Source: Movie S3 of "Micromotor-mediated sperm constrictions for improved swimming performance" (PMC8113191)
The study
The authors capture single bovine sperm cells in 3D-printed, iron-coated microcaps to make magnetically steerable micromotors. They compare caps of two inner designs, with and without a static magnetic field, and film how the head, flagellum and cap move. Freely swimming cells are the reference.

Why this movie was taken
It shows a single sperm cell without a microcap, as the reference for analysing the flagellar beat and the cell's orientation. Sperm are thawed from cryopreserved semen of one bull, selected by swim-up and filmed in SP-TALP medium in a channel 150 µm high, on a stage at 38 °C. Single panel, phase contrast, no fluorescent marker; grey levels are phase-contrast brightness. Recorded at 500 frames per second and played 20 times slower; the printed clock runs from 0.000 to 0.500 sec. No scale bar is visible in the frames supplied. No magnetic field is mentioned for this movie.

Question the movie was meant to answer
How do the shape of the flagellum and the appearance and orientation of the head change over time in a freely swimming cell?

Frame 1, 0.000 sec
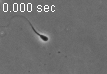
A single bull sperm is caught in mid-beat, with its flagellum curved in alternating directions along its length: a gentle bend near the neck, a broad opposite arch further back, and another reversal near the tip. This is the shape expected of bends travelling from neck to tip, though one frame cannot show travel.

The head carries the packed nucleus and acrosome. Behind it, the midpiece wraps mitochondria around the axoneme, where dyneins use ATP to slide microtubule doublets; anchorage at the neck and elastic links turn sliding into bending. At this scale viscosity dominates and inertia is negligible, so thrust comes from the travelling asymmetry of the wave, and the head must swing and turn to balance the flagellum's forces and torques.

The proximal flagellum is thick and dark, while the distal part is thinner and fainter, consistent with its taper, although some may also lie out of focus. The bull sperm head is a flattened paddle, so its projected width and brightness report roll. Here it is uniformly dark, teardrop-shaped and ringed by a bright phase halo, with a width about 0.4 of its length. A flat bull head is about half as wide as long (PMC10778289), so this one is probably somewhat tilted but nearer flat-on than edge-on. The movie will test whether head appearance changes with the beat, giving the uncapped reference for later micromotors.

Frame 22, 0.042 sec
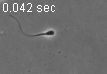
The sperm sends a bend down its flagellum while its flattened head rolls through edge-on. The bend beside the neck moves steadily back over the first 0.02 sec, supporting the travelling wave that yields thrust without inertia. By 0.028 sec the flagellum looks almost straight, and a new bend then forms behind the midpiece, curving to the same side in projection.

The head swings by roughly 45 degrees, probably balancing lateral forces and torques from the flagellum. It narrows, flashes at 0.028 sec, then broadens and darkens. The flash fits an edge-on paddle with a longer optical path, not a change in the cell; the broad, dark head is then nearer flat-on.

The distal flagellum fades and later sharpens to its tip, so the beat probably leaves the focal plane. A half-turn roll would put an opposite bend on the same projected side, but the head could instead have rocked back; these views cannot decide.

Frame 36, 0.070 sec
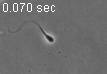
The sperm launches a bend of the opposite side while the older one runs off its tail. At 0.046 sec the midpiece begins to arch beside the neck; this bend then deepens and travels back onto the principal piece, as expected if dynein activity has switched to the opposing doublets. Ahead of it, the older bend reaches the distal flagellum and tightens into a hook, shrinking by 0.070 sec.

The head turns through roughly 60 degrees, fastest between 0.046 and 0.060 sec, then starts to swing back as a slight reverse curvature appears at the neck. If that is the next bend, half a beat takes about 25 ms, tentatively 20 Hz. The head moves sideways more than forward, the recoil cost of a wave whose net thrust accumulates over cycles.

This reversal happens without an edge-on flash: the head stays broad and dark until narrowing slightly at the end. Bend reversal therefore need not coincide with an edge-on roll. The distal fading again suggests out-of-plane beating.

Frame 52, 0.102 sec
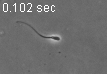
The sperm rolls through edge-on a second time, and its beat leaves the focal plane as it does so. The reverse curvature beside the neck was indeed a new bend: it deepens along the midpiece by 0.076 sec and moves back, then flattens in projection as the head narrows and flashes from 0.086 to 0.092 sec. By 0.090 sec the visible flagellum is short, straight and ends abruptly at a dark point, so the distal part probably tilts steeply out of focus rather than straightening. A bend to the same projected side then appears near the neck by about 0.098 sec and deepens, with the tail sharp almost to its tip.

This repeats the sequence around 0.028 sec, about 60 ms earlier. The bend seen after the flash lies nearer the neck than the one before it, so it is probably a new launch. Launches near 0.046, 0.072 and 0.098 sec keep the beat near 20 Hz. Successive bends should alternate, so one on the same projected side suggests a half-turn, although a rocking motion is not yet excluded.

The head swings back roughly 30 degrees and advances about three-quarters of its length. Its stripes are probably image artefact, not structure.

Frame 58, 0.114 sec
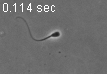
The sperm carries its new bend back along the flagellum while the head rolls from nearly edge-on toward flat-on. The curve behind the midpiece deepens and moves slightly more than one head length tailward in 12 ms, leaving the proximal flagellum straighter. Assuming a typical 9 µm bull head, the wave runs at roughly 1 mm/s; combined with a beat near 20 Hz, that gives a wavelength near 50 µm, close to the length of the tail and fitting its S shape. The opposite distal curve tightens at the same time.

The head swings steadily by about 30 degrees and shifts roughly half its length sideways with little advance, probably the recoil to this bend. It broadens and darkens, supporting the roll reading.

No clear opposite bend has yet appeared at the neck. With the last launch near 0.098 sec, a 20 Hz beat would make the next due only around 0.122 sec, so none is missing. The roll's direction remains undecided.

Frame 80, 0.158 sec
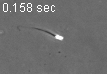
The sperm launches the opposite bend at its neck, then rolls edge-on a third time. Slight reverse curvature at 0.122 sec becomes a clear arch by 0.128 sec, about 24 ms after the last launch, as a 20 Hz beat predicts. This bend travels tailward at about one head length per 8 ms, supporting a wave near 1 mm/s, while the older bend shrinks into a tip hook.

The head swings roughly 50 degrees, mostly before 0.128 sec, probably recoiling from the new bend, then turns back only about 10–15 degrees. It narrows progressively from about 0.132 sec and flashes from 0.154 sec, while the distal flagellum fades, consistent with a roll that tilts the beat out of focus.

This flash comes about 70 ms after the last, against 60 ms before, so edge-on poses do not keep step with a beat of about 50 ms. A shallow bend forms behind the neck near 0.144 sec, opposite to the arch running down the tail; as the head flashes, the curve there comes to lie on the other projected side. A half-turn would reverse the projection of that one bend in just this way, but it is too shallow here to be proof.

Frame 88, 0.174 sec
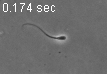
The sperm rolls out of its third edge-on pose and, as it does so, starts a new bend at the neck. The head stays bright to 0.160 sec, loses its flash by 0.168, and is dark by 0.172, broadening slightly at 0.174. The paddle is therefore turning away from edge-on but probably remains tilted. The distal flagellum sharpens over the same time, so the beat is returning toward the focal plane.

The arch behind the midpiece deepens and moves tailward by about one head length per 10 ms relative to the head, again near 1 mm/s. The opposite curve is slight at 0.168 sec and clear by 0.172, restoring the S shape, probably as dyneins on opposing doublets take over. The head swings only about 20 degrees, mostly as this neck bend forms, and advances about a third of its length.

The reversal follows the flash by about 12 ms, against roughly 18 and 36 ms earlier, further evidence that beat and roll are loosely timed. Roll direction remains unresolved.

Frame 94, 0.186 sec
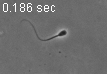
The sperm drives the bend it began near the neck back onto the principal piece, while its head finishes rolling from tilted to nearly flat-on. The bend deepens and travels slightly more than one head length in 12 ms, again near 1 mm/s, leaving the midpiece almost straight. The older opposite bend tightens at the tail end.

The head broadens until about 0.180 sec and then holds its width, yet the bend keeps sharpening. Curvature is therefore probably growing, not just becoming easier to see as the cell rolls. Active sliding by dyneins could do this, helped by the flagellum becoming thinner and more flexible away from the stiff midpiece.

The head swings about 30 degrees, slowing toward the end, and shifts roughly half its length sideways with little advance, probably the recoil to this bend. The distal flagellum grows fainter although the head is broad, so the tail end may leave focus without the head turning edge-on. No new neck bend is visible yet.

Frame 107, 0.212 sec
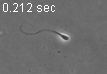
The sperm launches the next opposite bend at its neck, sending the older one into its distal flagellum. Slight reverse curvature at 0.190 sec is clear by 0.194, then deepens into an arch that moves tailward by a little under one head length between 0.200 and 0.212, somewhat slower than before. The older bend becomes a terminal hook.

The head swings about 55 degrees, mostly from 0.190 to 0.208, and moves half its length sideways but only a quarter forward, probably recoiling from the new bend. It narrows from about 0.194 but stays dark, so it is tilting away from flat-on, probably toward another edge-on pose.

This neck bend follows its predecessor by about 22 ms, close to the 24–26 ms between earlier launches. The beat therefore stays near 20 Hz throughout if each same-side bend reappearing after a flash is counted as a new one. That favours a half-turn at each flash, without excluding rocking.

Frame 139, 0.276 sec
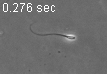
The sperm rolls through edge-on at about 0.228 sec, launches two further bends, and by 0.276 sec is nearing edge-on again: the head is narrow and has begun to pale, but has not flashed. After the flash the visible arch sits nearer the head than before, although bends should only travel tailward. It is therefore probably a newly launched bend on the same projected side, strengthening the half-turn reading, though foreshortening could still mislead.

The distal flagellum fades at 0.234 and stays faint while the paddle turns broad and dark, returning by about 0.266. A reverse neck bend starts by 0.244, is strong by 0.254 and travels to the tail end; opposite curvature follows at the neck by about 0.266, again close to half a 20 Hz beat later. The head swings about 50 degrees as the first of these bends forms, again probably recoil.

Flashes now come 60–70 ms apart. If each is a half-turn in the same direction, the cell rotates near 8 Hz against a beat near 20 Hz, so roll and beat need not lock. The head advances about three-quarters of its length in 64 ms, roughly 0.1 mm/s, a tenth of the wave speed: slow progress is normal for viscous propulsion.

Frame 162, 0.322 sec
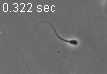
The sperm rolls through its fifth edge-on pose and sends a wave through the out-of-focus plane as it does so. The head flash lasts from 0.280 to 0.290 sec, about 57 ms after the last; flashes are therefore 57–70 ms apart, still near 8 Hz if each is a half-turn in the same direction. While the head is bright, the middle of the flagellum fades between visible proximal and distal parts. This faint stretch shifts tailward by roughly one head length from 0.284 to 0.292, consistent with a bend travelling toward or away from the objective. The beat plane probably turns with the head.

As the paddle darkens and broadens, an arch deepens behind the midpiece and moves back, then slight opposite curvature at 0.314 becomes a clear neck bend by 0.322. The arch appears nearer the neck than the same-side bend seen before the flash, again favouring a new bend and a half-turn, though rocking remains possible. The head swings roughly 40 degrees one way and back, probably as recoil, and advances about a third of its length.

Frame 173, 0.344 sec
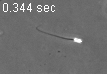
The sperm rolls into its sixth edge-on pose while its neck bend runs down the tail. The bend moves about three head lengths tailward in 22 ms, slightly above 1 mm/s, leaving the proximal flagellum nearly straight and ending as a small terminal hook.

The paddle narrows to roughly half its width by 0.332 sec, loses its darkness by 0.340 and flashes at 0.344. The distal flagellum already fades by 0.330, so the beat plane is probably tilting with the head; foreshortening may exaggerate the straightness.

This flash comes 60 ms after the last. Six flashes now average about 63 ms apart, keeping the inferred rotation near 8 Hz if each is a half-turn. By 0.344 a slight curve behind the neck lies on the same projected side as the departing bend, possibly the next bend seen after a half-turn. The head swings only about 15–20 degrees and advances half its length, probably because less lateral force acts in the image plane.

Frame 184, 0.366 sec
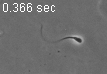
The sperm rolls out of its sixth edge-on pose as the slight curve behind its neck grows into a full bend. That curve deepens from 0.348 sec and travels about two head lengths tailward by 0.366, again near 1 mm/s, so it was a new bend. It lies on the same projected side as the bend launched about 30 ms earlier, before the flash, with no opposite bend between them; a half-turn explains that more easily than rocking back would.

Opposite curvature begins at the neck around 0.356 and is clear by 0.362, probably as dyneins on opposing doublets take over. Two launches in roughly 40 ms put the beat at about 20–25 Hz.

The head loses its flash by 0.352, then shows a dark rim around a pale core until 0.358 before turning evenly dark and somewhat broader. The dense paddle's optical path is probably shortening as it tilts, rather than its contents changing. The bend's trough stays faint beside a sharp midpiece, suggesting that part of the beat is still out of focus.

The head swings about 35 degrees as the neck bend forms, with almost no net advance, probably recoil.

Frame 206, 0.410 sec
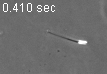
The sperm rolls into its seventh edge-on pose as its neck bend runs off down the tail. The arch travels about three head lengths tailward between 0.366 and 0.388 sec, slightly above 1 mm/s, and the older bend shrinks to a terminal hook. Opposite curvature appears behind the neck by 0.388, roughly 25–30 ms after the last launch, consistent with a beat near 20 Hz.

The paddle is broadest around 0.374–0.380, midway between flashes about 63 ms apart, as a fairly steady roll would give, though its width alone would also fit rocking. It then narrows, pales and flashes from 0.404. As it does, the new bend flattens until the visible flagellum is straight at 0.410 and stops abruptly. The beat plane has probably turned nearly parallel to the viewing axis, with the bright end marking where the tail bends steeply out of focus, rather than the flagellum stopping.

The head swings about 25 degrees, then back about 40, probably recoil, and advances just over half its length.

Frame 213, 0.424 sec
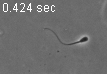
The sperm rolls out of its seventh edge-on pose as a new bend grows from its neck and the beat returns to the focal plane. The flash persists at 0.412 sec, breaks into a pale core with bright margins by 0.416, and gives way to a dark head by 0.420 that then broadens. At the inferred 8 Hz, that change takes only about 25 degrees of roll, so phase contrast probably exaggerates a steady rotation into a sudden switch.

Slight curvature at the neck by 0.412 deepens into an arch that moves about one head length tailward in 8 ms, again near 1 mm/s. It follows the launch around 0.388 by about 24 ms, consistent with a 20 Hz beat. The visible flagellum becomes about a third longer along its curve, and its abrupt end is replaced by an opposite distal curve, supporting the view that it had tilted rather than stopped.

The head swings about 30 degrees and shifts sideways with almost no advance, probably recoil. The new bend lies on the same projected side as the one launched before the flash, as it has after earlier flashes. Turning over to the other face explains this repeated reversal better than rocking back does.

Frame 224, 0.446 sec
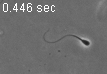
The sperm shows most of one full wave in the focal plane: it launches an opposite bend at its neck while the older bend becomes a large distal hook. Reverse curvature is slight at 0.432 sec, clear by 0.436 and a strong arch by 0.446, about 20 ms after the last launch. The older bend tightens while moving roughly two head lengths tailward, and the curve ahead of it runs off the tip. Because the head stays broad meanwhile, much of this tightening is probably real curvature growth, driven by dyneins in the thinner principal piece.

Neighbouring bends now lie about 2.7 head lengths apart, giving a wavelength near 50 µm. With a beat near 20 Hz this predicts the observed 1 mm/s.

The head swings about 55 degrees as the neck bend forms and shifts half its length sideways with little advance, probably recoil. Its slight narrowing by 0.446 may begin the next roll.

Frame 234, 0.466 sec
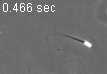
The sperm rolls into its eighth edge-on pose as its neck bend runs down the tail. Relative to the head, the arch travels a little over two head lengths in 20 ms, again near 1 mm/s, and the large distal hook shrinks to a small one at the tip.

Slight opposite curvature appears behind the neck by 0.456 sec, about 24 ms after the last launch, consistent with a 20 Hz beat. It flattens rather than deepening, probably because the beat plane is turning toward the viewing axis: the paddle narrows over the same time, pales from 0.460 and flashes by 0.466. The principal piece fades behind a sharp midpiece, while the tip hook stays visible, so the bend between them probably lies out of focus.

This flash comes about 58 ms after the last. Eight flashes average about 62 ms apart, so rotation stays near 8 Hz if each is a half-turn in the same direction. The head swings only about 15 degrees and advances about a quarter of its length, probably because the lateral forces now point partly out of the image plane.

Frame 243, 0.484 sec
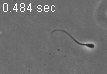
The sperm rolls out of its eighth edge-on pose, its existing bend emerges on the other projected side, and a new opposite bend starts at the neck. The flash weakens at 0.468 sec, breaks into a pale core with bright margins by 0.472 and gives way to a narrow dark head by 0.476, which then broadens. The seventh flash faded in the same order and almost as fast, as expected if the same paddle repeatedly turns through the same angles.

The arch already lies about two head lengths behind the neck by 0.472, where the shallow bend that began near 0.456 should have travelled, so it is probably that bend and not a fresh launch. Yet it now curves to the opposite side from the shallow bend seen before the flash. Rolling through edge-on to the other face reverses a bend's projection like this; rocking back would not. The arch moves tailward about one head length in 12 ms. Slight reverse curvature at the neck by 0.476 is strong by 0.484, roughly 20–25 ms after the last launch, again near 20 Hz. The head swings about 20 degrees with it, probably recoil.

The stretch beyond the arch fades away by 0.480 although the head is dark, so the tail end probably still bends out of focus: the beat is not confined to one plane.

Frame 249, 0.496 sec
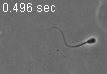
The sperm carries its new neck bend back onto the principal piece while its head rolls toward flat-on. The bend moves about one and a half head lengths tailward in 12 ms, again near 1 mm/s, and deepens, leaving the midpiece almost straight. The older bend tightens toward the tail end, restoring a strong S shape. No fresh neck bend is visible by 0.496 sec, about 20 ms after the last launch, so a 20 Hz beat makes one nearly due.

The head swings about 30 degrees, fastest before 0.492, and shifts just over half its length sideways with little advance, probably recoil from this bend. It broadens and stays dark, about 30 ms after the last flash. Half the 62 ms flash spacing should bring the paddle near flat-on, and it is now as broad as at any time in the movie, so this supports a regular roll. The distal arch grows fainter even as the head broadens, again suggesting that the beat is not confined to one plane.

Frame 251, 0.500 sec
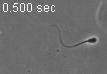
The sperm begins reversing curvature at its neck as the previous bend travels down the principal piece. The midpiece, almost straight at 0.496 sec, turns slightly the opposite way beside the head by 0.500. This is probably the next launch, about 24 ms after the last as a 20 Hz beat predicted, though the movie ends before it can deepen. The existing arch moves nearly half a head length tailward in 4 ms, again near 1 mm/s, while the fading older bend shrinks at the tip. The head turns only about 5–10 degrees, stays dark and advances about a tenth of its length.

Over half a second, this uncapped cell repeatedly sends bends tailward while its head swings from side to side and turns edge-on about every 62 ms. At each of the eight edge-on poses the wave reverses its projected side while its travel and timing continue, so the cell turns over to its other face instead of rocking back. If every half-turn goes the same way, it rolls near 8 Hz; this view cannot show whether the direction ever alternates. A cap that restricts the head could alter both recoil and roll, which this reference lets the authors test.

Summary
A bull sperm swims by sending alternating bends from neck to tip. Dyneins slide microtubule doublets in the axoneme, and anchorage and elastic links turn the sliding into bending. Against viscous drag, the travelling wave gives thrust while the head recoils.

Opposite bends started at the neck about every 24 ms (for example 0.432, 0.456, 0.476 and about 0.500 sec), giving a beat near 21 Hz. Bends travelled at roughly 1 mm/s, assuming a 9 µm head, and ended as shrinking tip hooks. The head swung up to about 60 degrees, yet the cell made net progress of only about 5.5 head lengths in 0.5 sec, near 0.1 mm/s.

The flattened head flashed around 0.029, 0.089, 0.158, 0.228, 0.285, 0.345, 0.408 and 0.466 sec, and was dark and broader between flashes. This fits edge-on poses every 62 ms or so. Around the flashes the flagellum often straightened or faded, probably because its beat plane turned with the head. Across every flash the wave kept travelling but reversed its projected side, as it would if the cell turned over to its other face.

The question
Largely answered for this cell. The flagellum's projected shape alternates between S-shaped waves (0.322, 0.424, 0.500 sec) and flatter, partly faded forms (0.158, 0.410 sec), as bends travel tailward and the beat plane turns. The head changes from dark and broad to narrow and bright (0.158 sec) and back, while its axis swings from side to side. The reversal of projected bends at all eight flashes shows half-turns about the long axis; rocking back to the same face would leave their side unchanged. This agrees with the authors' title, which calls the cell rolling. If all half-turns go one way, the roll is near 8 Hz. The direction, and whether it ever alternates as reported for mouse sperm (PMC6023239), cannot be read from one focal plane. One cell filmed for half a second cannot show variation between cells.

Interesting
First, roll and beat are unlocked: flashes come 57–70 ms apart, against a beat of about 48 ms. Turning over also hides the true beat: in projection, curvature varies mainly near 13 and 29 Hz, about 8 Hz either side of 21 Hz. In other bovine sperm, head spin averaged about 26–38 rad/s in common swimming modes, and cells that did not spin lay close to the chamber surfaces (PMC6199306). Roll rate here may therefore depend on three-dimensional beat shape and distance from the wall. I am sure of the mismatch, less of the cause. Holographic tracking of head and flagellum, at varied distances from the wall, would test it and give the roll direction.

Second, the distal flagellum sometimes fades while the head is dark or broad (0.186, 0.484, 0.496 sec). The beat may twist out of plane, although whole-cell tilt could also blur the tip. I am moderately sure; multifocal imaging could measure torsion.

Third, bends often sharpen on the principal piece while the midpiece straightens, even with a steady head width (0.180–0.186 sec). Lower distal stiffness or continued dynein work could explain this. I am fairly sure of the sharpening, unsure of the mechanism. Three-dimensional curvature maps in media of different viscosity, combined with stiffness measurements on dynein-inhibited flagella, could separate these.

